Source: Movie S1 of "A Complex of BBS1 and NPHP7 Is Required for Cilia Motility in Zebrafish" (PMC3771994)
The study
The authors use morpholinos to knock down bbs1 and nphp7.2, zebrafish counterparts of two human ciliopathy genes, and examine embryo development, the pronephros (embryonic kidney) and its cilia. They also test whether the two gene products interact.

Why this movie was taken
It is a control recording for comparison with knockdown embryos. It shows the anterior part of the pronephric tubule in a living control embryo at 55 hours post-fertilization, from the Tg(βact:Arl13b-GFP) line, in which GFP labels cilia (bright in this greyscale image). According to the methods, controls received p53 morpholino only. The embryo was treated with BDM to remove interfering signal from blood flow and mounted in agarose. Single-panel live confocal imaging, 25× objective, 30 frames per second, replayed in real time; the 60 frames would cover about 2 s if none were dropped. No clock is printed. Scale bar 10 µm.

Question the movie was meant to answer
How, if at all, do the cilia in the anterior pronephric tubule of a control embryo move?

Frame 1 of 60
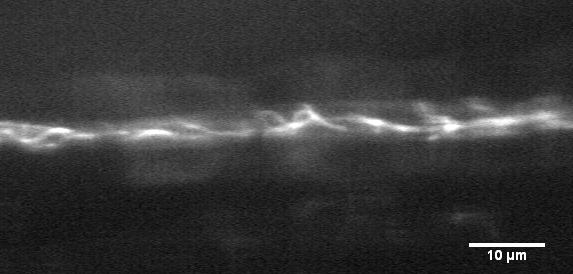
The pronephric tubule is the embryo's first kidney duct, an epithelial tube whose cells project cilia into a narrow lumen. Arl13b-GFP sits in the ciliary membrane, so the signal marks cilia while the surrounding epithelium stays nearly dark. In other zebrafish work, this tubule carries single-ciliated cells and, in some segments, multiciliated cells whose cilia gather into bundles. Dynein motors slide microtubule doublets in the axoneme, and the resulting bending waves help push fluid toward the cloaca. BDM inhibits muscle myosin and so suppresses the heartbeat, but it is not expected to block axonemal dynein directly; any rapid bending should therefore come mainly from the cilia themselves. This p53-morpholino control supplies the baseline against which loss of bbs1 or nphp7.2 can be judged.

Here the cilia fill a strip only a few micrometres wide and lie mostly along the tubule axis, as expected for long cilia confined in a slender lumen. Brighter strands are probably overlapping cilia or bundles. Near the middle, cilia arch and meet in a sharp peak, while neighbours lie flatter, so they hold different curvatures at this instant. That would fit different phases of a beat, but immotile bent cilia could look the same; one frame cannot establish motility, beat frequency or flow direction.

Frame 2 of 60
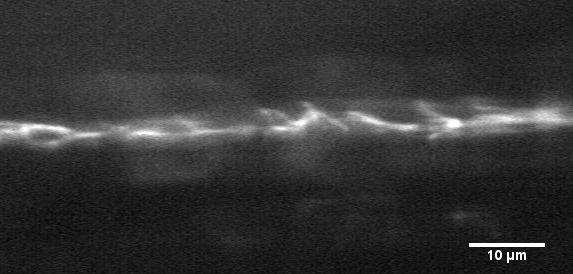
The cilia are changing shape within a single frame interval, about 33 ms, which makes active, dynein-driven bending the likeliest explanation and weakens the earlier alternative of immotile bent cilia. At one end of the visible tubule, strands that crossed diagonally now bow apart around an open gap roughly 5 µm long, then converge again. Near the middle, the sharp arch has separated into more distinct oblique strands, and the cilium or bundle beside it has become a cleaner, sloping curve.

The faint surrounding epithelium does shift, but only by about 0.2 µm and as one piece, so drift or a twitch of the whole embryo does not account for these larger, local changes. Passive bending by luminal fluid or neighbouring cilia could contribute, as could cilia moving through the focal plane.

In other work, zebrafish pronephric cilia beat at roughly 20 Hz or faster; at such rates one frame interval would span much of a cycle. Two frames therefore cannot give wave direction, frequency or coordination.

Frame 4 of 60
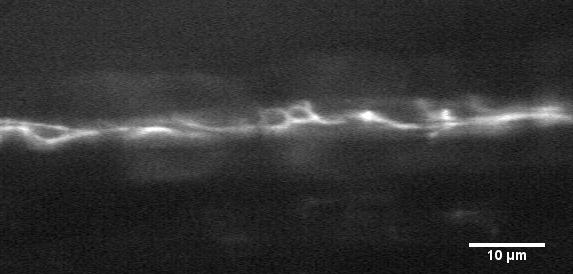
The cilia keep bending while some of their attachments appear to stay put, as expected of axonemes driven by dynein from basal bodies anchored in the epithelium. In the middle of the tubule, the oblique strands first flatten into an almost continuous line along the lumen, then about 33 ms later arch into two small loops 2-3 µm across. A short stub beside them holds nearly the same place throughout, as do stubs farther along, so these are probably ciliary bases near the apical surface.

The open gap at one end also becomes lopsided as one strand bows toward the wall. The sloping neighbour changes mainly at its upper end, where the signal condenses into a spot, perhaps from overlap or bending along the viewing axis. This uneven change makes bulk fluid displacement a less complete explanation. The loops may be crossing cilia, or one cilium caught in two positions during an exposure; the 67 ms sequence still cannot give beat frequency or wave direction.

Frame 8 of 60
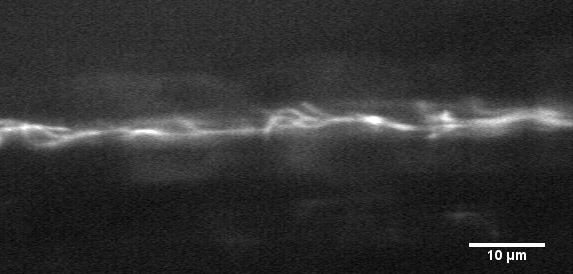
The cilia pass through recurring bends rather than settling into a new position, as expected of sustained dynein-driven beating. Over about 133 ms, the two mid-tubule loops give way to a single arch. A cilium or bundle beside it twice points obliquely into the lumen, apparently ending free, and twice lines up with its sloping neighbour to form one smooth curve.

On that neighbour, the bright spot shifts 1-2 µm per frame along the shaft, reappears near its starting side, then shifts the same way again. This fits a bend or a crossing point travelling along the axoneme and repeating. However, if the cilia beat near the roughly 20 Hz known from other work, 30 frames per second undersamples them, so the apparent direction and speed could be false.

The gap at the end of the tubule also narrows and reopens, while the short stubs keep their places, supporting anchored bases. Coordination between neighbours remains unresolved.

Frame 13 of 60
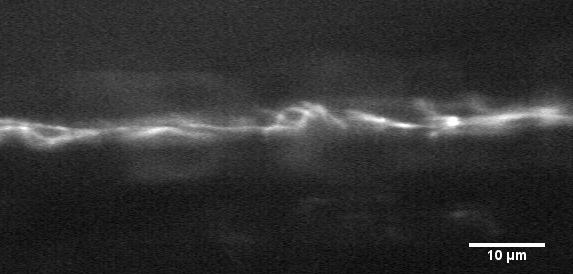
The cilia are now repeating a recognisable beat cycle. The mid-tubule group goes from several splayed strands that reach its sloping neighbour, to a compact arch with a sagging strand, to a loop with a free, down-curved end. It then passes through much the same three shapes again over the next 100 ms. The match is not exact, as expected if several overlapping cilia contribute. The cilia among the stubs share this three-frame recurrence, but the neighbour and the gap at the tubule's end come back nearer four, so touching cilia do not all seem to keep the same rhythm.

Dynein-driven beating from anchored bases remains the best explanation. The whole tissue also sways as one piece by about 0.4 µm, roughly once every nine frames, but that is too slow and too uniform to produce these bends; its source cannot be seen here. At 30 frames per second, a three-frame repeat fits 10 Hz, but equally 20 Hz, close to the rate known from other work. If it is 20 Hz, the bends' apparent order would be reversed, so neither wave direction nor flow can be read here.

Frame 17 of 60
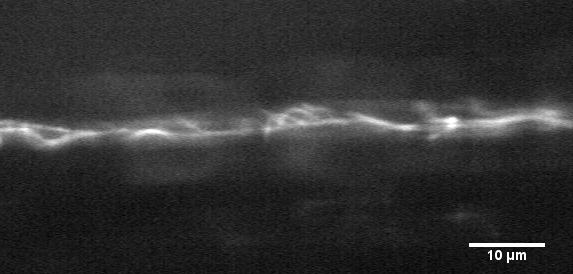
The cilia keep beating steadily, with no sign of slowing or changing waveform. The mid-tubule group opens from its loop into splayed strands that reach the sloping neighbour, tightens into an arch with a sagging strand, loops again with a free end, then splays once more. The two loops, 100 ms apart, match closely. The second splay is flatter, its lowest strand nearly straight, so the beat is either not exactly three frames long or varies slightly from stroke to stroke.

At the tubule's end, the gap closes to a small loop and is sagging again after about four frames, strengthening the hint of a separate rhythm. Read directly, these repeats mean about 10 and 7.5 Hz; undersampled, they fit 20 and 22.5 Hz, both near published rates. Each cilium's dyneins probably set its own pace, with only loose hydrodynamic coupling between groups. The stubs stay anchored, but wave direction and flow remain unreadable.

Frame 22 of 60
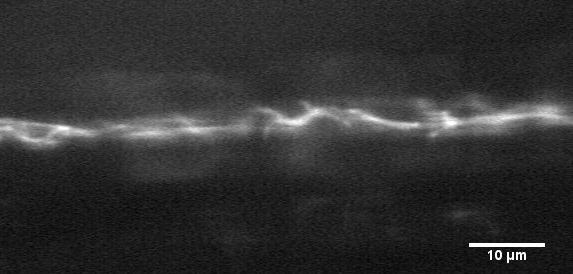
The cilia keep beating, and the separate rhythms along the tubule are now clearer. The mid-tubule group splays, arches with a sagging free tip, and then curves downward at its end. It repeats those shapes over the next three frames, in step with the cilia among the stubs. At the tubule's end, the gap sags, narrows to a slim loop, then returns to its sagging and open shapes four frames later, which strengthens the earlier hint of a separate pace.

The sloping neighbour also keeps to nearer four frames: its bright spot moves about 1 µm per frame away from the mid-tubule group for three frames, then vanishes, leaving a smooth curve. This cilium or bundle is probably slipping in phase against the group it touches, so any hydrodynamic coupling between them looks weak. Shifting overlaps or focus could mimic slippage, and undersampling still hides wave direction. The mid-tubule group also forms an extra loop near its base in one stroke, probably from several cilia crossing out of phase.

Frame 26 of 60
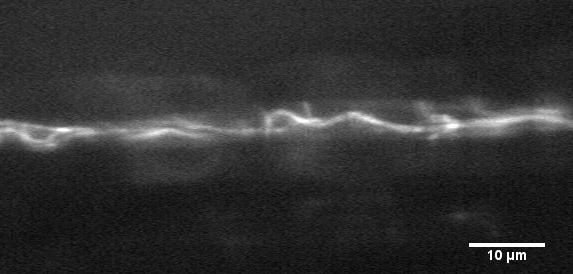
The cilia keep beating without slowing, and the mid-tubule group and its sloping neighbour briefly come into line. In successive frames the group splays toward the neighbour, tightens into a loop with a free tip, becomes a low arch with its tip bent down, and then reaches the neighbour again. This time the two form one smooth wave with crests about 9 µm apart, probably separate cilia or bundles overlapping with matched bends.

The neighbour's bright spot appears at its upper end, shifts nearly 2 µm along the shaft and vanishes, before a crest forms again near where it began. That single three-frame match does not show the two are locked: the neighbour as a whole still resembles itself best after four frames and the group after three. Their alignment is more likely a passing coincidence between two different paces, so phase slippage and weak coupling still fit.

At the tubule's end, the sagging loop returns after four frames, again supporting a separate pace there. The mid-tubule stub stays fixed as the strands beside it bend, consistent with an anchored base; aliasing still hides wave direction.

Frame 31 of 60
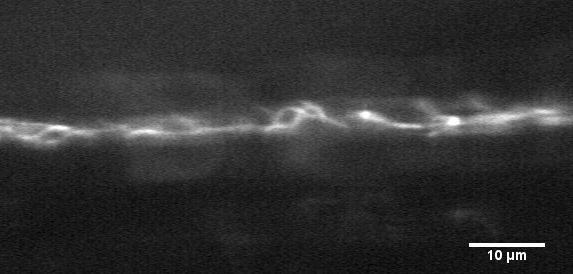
The cilia keep beating vigorously, but neighbours hold slightly different rhythms. The mid-tubule group closes into a ring with a free, down-curved tip, splays, arches, and forms nearly the same ring and tip again three frames later. The sloping neighbour takes longer: its bright spot shifts about 1.5 µm along the shaft and vanishes, but by the group's next ring it lies about 1 µm short of its earlier place, closer to where it was four frames before. The two are therefore slipping in phase again. Independently paced axonemes with weak coupling fit this, though overlap or focus could contribute.

The cilia among the stubs and those at the tubule's end also come closest to repeating after four frames, suggesting about 7.5 Hz or, undersampled, 22.5 Hz.

The mid-tubule stub is not rigid, as I implied: it stands upright, then continues as a curved strand while its wall end stays within about 1 µm. It is probably the anchored proximal part of a beating cilium.

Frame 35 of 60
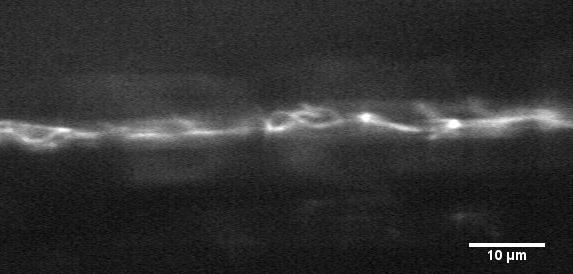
The cilia keep beating, and those among the stubs now show a moving shaft beside a fixed attachment. Their bright spot, probably overlapping cilia or one bending along the viewing axis, splits in two, then lies about 1 µm closer to one wall. It drops back across the lumen between two frames and ends within a few tenths of a micrometre of where it began. The short stub next to it barely moves, as expected if dyneins bend axonemes held by anchored basal bodies.

This path takes four frames, as does the sloping neighbour's spot, which shifts along its shaft, vanishes, reappears and regains its starting place. The mid-tubule group instead splays again after three frames, though now with two loops. Different paces in touching groups again favour weak coupling. The tubule's end also comes back after about four frames, although its gap reopens wider than before. Undersampling still hides true frequency and wave direction.

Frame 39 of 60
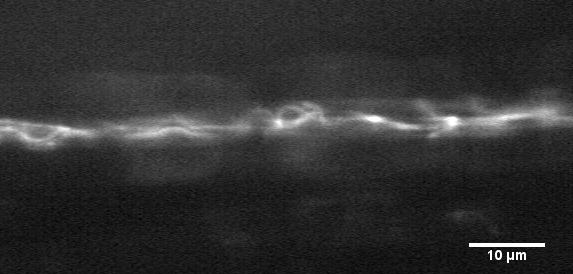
The cilia keep beating, and touching groups still appear to run at different paces even though single strokes blur the contrast. The mid-tubule group goes from splayed loops to a crest with a free tip, then a compact arch, then holds a similar ring for two frames, so it does not splay again on the third. Its sloping neighbour, for once, recurs after three frames: its bright spot shifts about 2 µm along the shaft, fades, returns to within a few tenths of a micrometre, then shifts again, though less far.

This stroke is the exception. Most of the neighbour's strokes so far have returned after four frames, which fits a period a little under four, about 7.5 Hz or, undersampled, 22.5 Hz. The mid-tubule group has recurred nearer three, about 10 or 20 Hz. One shared period would not make these groups drift past each other as they have over 1.3 s, so separate paces with weak coupling remain the better reading, with overlapping cilia blurring individual matches.

The tubule's end still regains its sagging gap after four frames, in keeping with its own, slightly slower apparent rhythm. Wave direction and flow stay unreadable.

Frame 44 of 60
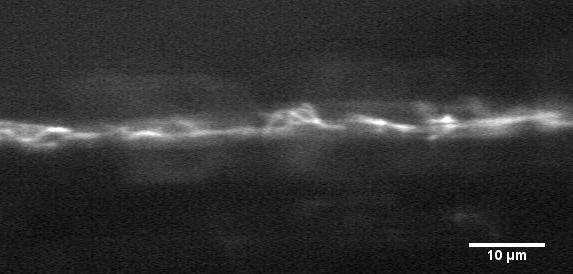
The cilia keep beating without slowing, and the sloping neighbour and the cilia among the stubs return after four frames while the mid-tubule group loses its three-frame repeat. The bright spot among the stubs regains its place beside the wall, then lifts into the lumen and breaks up, as it did four frames earlier. On the neighbour, the spot vanishes, re-forms at the upper end and shifts about 1.4 µm per frame along the shaft, coming within about 0.7 µm of its starting place by the fourth frame. The mid-tubule group opens toward this neighbour and closes into a ring again, smaller and nearer its base, but it does not match its own shapes three or four frames before.

Instead, its trough and crest at frame 41 closely repeat those of frame 22, about 0.63 s earlier. Two or more overlapping cilia with different beat rates would realign only now and then in this way, although a slow change in waveform is also possible.

At the tubule's end the sag returns after four frames, though deeper. A four-frame return is too coarse to decide whether it shares the neighbour's pace: about 7 and 7.5 Hz, or 23 and 22.5 Hz undersampled, both fit one stroke. Wave direction remains unreadable.

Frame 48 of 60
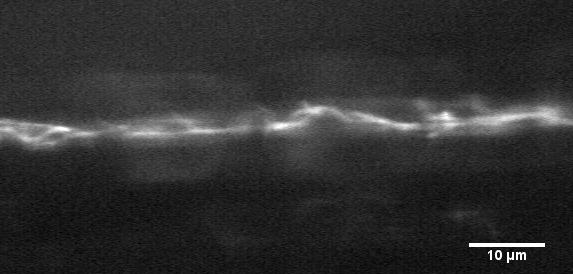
The cilia keep beating at full vigour, but the mid-tubule group now repeats only in part. Its ring and sagging free tip give way to a down-bent arch, then to splayed strands, one stretching almost straight to the sloping neighbour. A sagging tip returns on the third frame, within about 0.5 µm of its earlier place, yet the strands behind it have a different form, and by the fourth the group and neighbour form one smooth wave instead.

The neighbour is more regular. Its bright spot vanishes, re-forms at the upper end and shifts roughly 2 µm along the shaft; it falls about 1 µm short of its starting place after three frames and regains it, much fainter, after four. The tubule's end and the stub cilia also come close to repeating after four frames. The group's shapes therefore still follow a different course from the neighbour it touches, as expected if several cilia in it beat at different rates.

When the tip sags, a second strand bridges to the neighbour, so at least two cilia are probably out of phase, or one was caught twice in an exposure. The group's wall end moves under 1 µm, as expected of anchored bases.

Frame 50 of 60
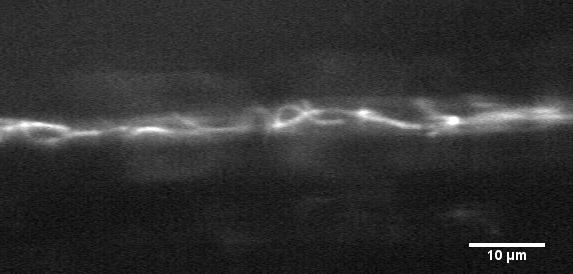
The cilia keep beating without slowing, and the mid-tubule group separates from its sloping neighbour again within about 67 ms. The smooth wave they shared first breaks, leaving a low, ragged arch beside the neighbour's rounded upper end. The group then opens a ring nearly 3 µm across at its anchored side and extends a sagging free strand toward the neighbour, while a fainter strand bridges to it. Ring, sagging tip and bridge recall the shape three frames earlier, so at least two cilia beating out of phase remains likely, although one cilium caught twice in an exposure would recur in the same way.

The neighbour's signal condenses at its upper end as this ring opens, and the scattered signal among the stubs gathers into one compact spot, probably through overlap or bending along the viewing axis. The group's wall end returns within about 1 µm, again supporting anchored bases. Two intervals cannot refine the beat period or reveal wave direction.

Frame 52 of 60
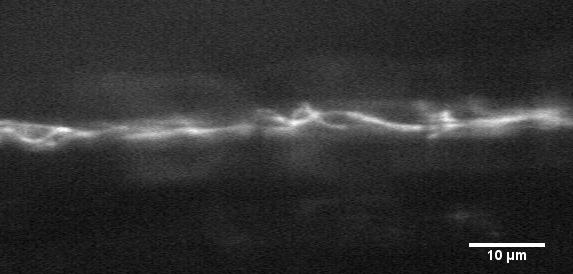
The cilia keep beating, and at the tubule's end the changing gap now looks like separate cilia crossing and parting. The two strands first enclose a slim lens. About 33 ms later the upper strand lies nearly straight and seems to end free in the lumen, while the lower one dips about 2 µm into a sharp trough. The lower strand then rounds out and meets the upper again, with a short extra strand beneath it. Different bends side by side in so narrow a space suggest overlapping cilia out of phase, though a strand leaving focus could also look free-ended.

The sloping neighbour's bright spot shifts nearly 2 µm along its shaft and then vanishes, leaving a smooth curve that reaches the mid-tubule group. That group's ring shrinks, yet its sagging tip stays within about 1 µm for all three frames, so its strands probably belong to different cilia. The stub cilia's spot splits and disperses, as before. Wave direction remains unreadable.

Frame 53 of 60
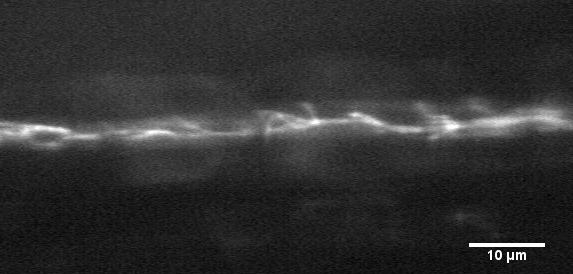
The cilia keep beating, and the sagging tip that had held its place for three frames is now gone, so that strand was not stalled. Within about 33 ms the mid-tubule group draws into a nearly straight strand running to its sloping neighbour, about 1 µm above where the tip lay. The tip may have swung up to join the bridging strand, or left the focal plane. Its apparent pause could reflect a different beat phase or undersampling.

On the neighbour, the smooth curve sharpens into a bend and the bright spot re-forms at the upper end, three frames after it last condensed there. Its lower end hardly moves, so this cilium or bundle is probably anchored on that side. The stub cilia's signal also gathers into one compact spot again after three frames, whereas the mid-tubule group does not regain its ring and sagging tip. Its overlapping cilia probably obscure any shared rhythm; wave direction remains unreadable.

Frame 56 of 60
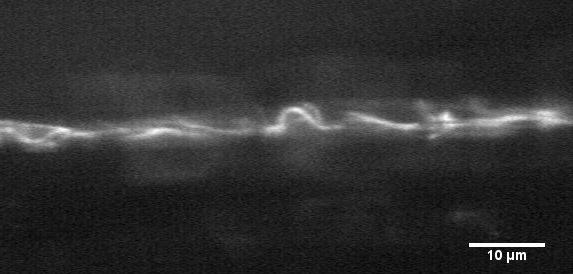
The cilia keep beating, and three groups now return closely to the shapes they held four frames earlier, while the mid-tubule group does not. In that group, the straight strand pulls away from the sloping neighbour, and the sagging free tip reappears and holds its place for three frames, just as it did before. Yet the strands behind it, which then closed into a small ring, now gather into one rounded arch nearly 3 µm high, which narrows by about 1 µm on its anchored side. The tip may lie near a point of little sideways motion in the wave, or belong to another cilium than the arch.

The neighbour's bright spot shifts about 1.5 µm per frame and vanishes, the stub cilia's spot breaks up, and the tubule's end repeats its slim lens, sharp trough and rounded sag. About 7.5 Hz, or 22.5 Hz undersampled, fits these three over one stroke, but the mid-tubule group keeps another course although it touches the neighbour. Similar periods elsewhere could simply reflect similar dynein-driven pacing, and do not prove coupling. Wave direction remains unreadable.

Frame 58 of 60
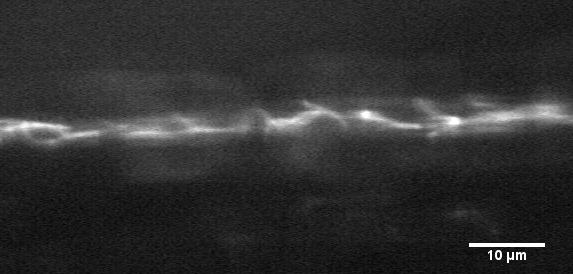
The cilia keep beating, and the mid-tubule bend now appears to move along a shaft whose two ends stay almost still. The tall, rounded arch compresses into a crowded loop and then flattens from nearly 3 µm to about 1.5 µm high, its crest shifting roughly 3 µm toward the sloping neighbour. Its wall end and faint, down-turned tip each hold within about 1 µm, so the tip is probably near a point of little sideways motion, as proposed earlier. A short strand pointing the other way emerges above the flattened crest, again suggesting at least two overlapping cilia.

The neighbour's upper end first rounds, then pulls back about 1 µm as its signal condenses into a bright spot. That combination favours bending along the viewing axis, which would concentrate the membrane Arl13b-GFP signal, over simple crossing. The stub cilia's spot also re-forms as the tubule-end gap narrows. Undersampling still makes the crest's apparent direction untrustworthy.

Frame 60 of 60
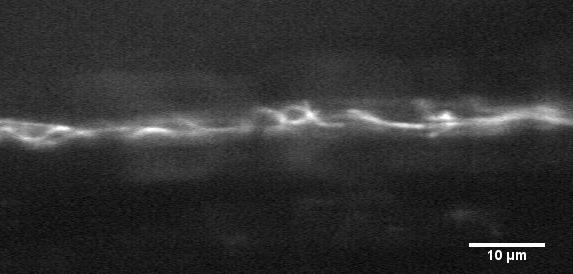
The cilia end the recording still beating at full vigour. The mid-tubule group's flattened crest opens into a ring about 4 µm wide, which tightens to roughly 3 µm, while its sagging tip stays within about 1 µm, supporting a point of little sideways motion. Two strands briefly reach toward the neighbour, again suggesting overlapping cilia. The group's shape is unlike that of four frames ago, so it still does not share the rhythm around it.

The neighbour's bright spot shifts about 1.5 µm and vanishes. Dimmer shaft now extends beyond the spot on both sides, so a travelling bend or crossing remains as plausible as the viewing-axis bending I favoured. The stub cilia's spot breaks up, and the tubule end again passes from slim lens to trough to rounded sag, both after four frames.

Over about 2 s, these control cilia sustain rapid, repeated bending from probably anchored bases, most likely dynein-driven. Each stretch keeps its own apparent pace: about 7.0 Hz at the tubule's end, 9.1 Hz in the stretch between it and the mid-tubule group, 7.75 Hz in the neighbour, and about 10 Hz in the mid-tubule group until roughly frame 37. Undersampled, these would be about 20-23 Hz, nearer published rates. Such differences argue against tight coupling along the tubule; wave direction and fluid flow remain undetermined.

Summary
The pronephric tubule is an epithelial tube whose cilia project into a narrow lumen. Arl13b-GFP marks the ciliary membrane. In other zebrafish work, axonemal dyneins bend such cilia and help drive fluid toward the cloaca.

Here the cilia lie mostly along the tubule axis and already change shape within the first interval (0-0.03 s). By about 0.4 s, loops, arches and splayed strands recur while short stubs beside them hold nearly still, as expected of shafts beating from anchored bases. The beating continues to the end (about 2 s) without visible weakening.

Neighbouring stretches keep different apparent rhythms. The tubule's end repeats at about 7.0 Hz, the next stretch at 9.1 Hz and the sloping neighbour at 7.75 Hz, each steadily throughout. The mid-tubule group repeats at about 10 Hz until roughly 1.2 s and then loses that pattern. The cilia among the stubs slow from about 9 to 7.5 Hz in the first second; if undersampled, that is a rise from about 21 to 22.5 Hz.

The whole tissue, stubs included, also sways as one piece by about 0.4-0.5 µm at 3.4 Hz. This is too slow and uniform to cause the bending. A residual heartbeat is possible, although embryos of this age averaged nearer 2.3 Hz elsewhere (PMC9634549); the source is not visible.

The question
The movie answers this partly. It shows clearly that control cilia are motile: they bend rapidly, repeatedly and throughout the recording, with undulating shapes largely confined to the lumen. Frames 1-4 show the change between successive frames, frames 8-17 the recurrence, and frames 53-60 its persistence. Dynein-driven beating is the best explanation, though dynein was not tested.

True beat frequency is ambiguous. Recurrences fit about 7-10 Hz or, if undersampled at 30 frames per second, 20-23 Hz, nearer the roughly 20 Hz of zebrafish olfactory-pit cilia (PMC8393663). The stretches are not locked to one rhythm, whichever reading is right. Wave direction and fluid flow cannot be determined, and one control recording cannot show what knockdown changes.

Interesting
First, cilia a few micrometres apart keep different clocks: over 2 s the 9.1 Hz stretch and the 7.0 Hz tubule end slip by about four cycles. This suggests that each cell's cilia set their own pace, with weak hydrodynamic coupling between cells. Confidence in the difference is high, in the cause low. Recording at several hundred frames per second, with cell borders labelled, and raising luminal viscosity could test it.

Second, the mid-tubule group carries a slow rhythm near 1.9 Hz beneath its 10 Hz one. Its frame 22 shape returns at frame 41, and frame 24's at frame 60, while its sagging tip can hold within about 1 µm as the arch reshapes (frames 50-52 and 54-60). This could be a second cilium whose fast beat, perhaps 28 or 32 Hz, is undersampled, or a truly slow one. Confidence in the rhythm is moderate, in its cause low; sparse ciliary labelling at high speed would separate these.

Third, a bright spot repeatedly forms on the sloping neighbour, shifts along the shaft and vanishes (frame 35 shows it strongly; frame 52 shows it gone). It could mean three-dimensional bending, or cilia crossing within a bundle. The spot is certain, its cause is not. Fast volumetric imaging, with basal bodies labelled to count cilia, would distinguish them.

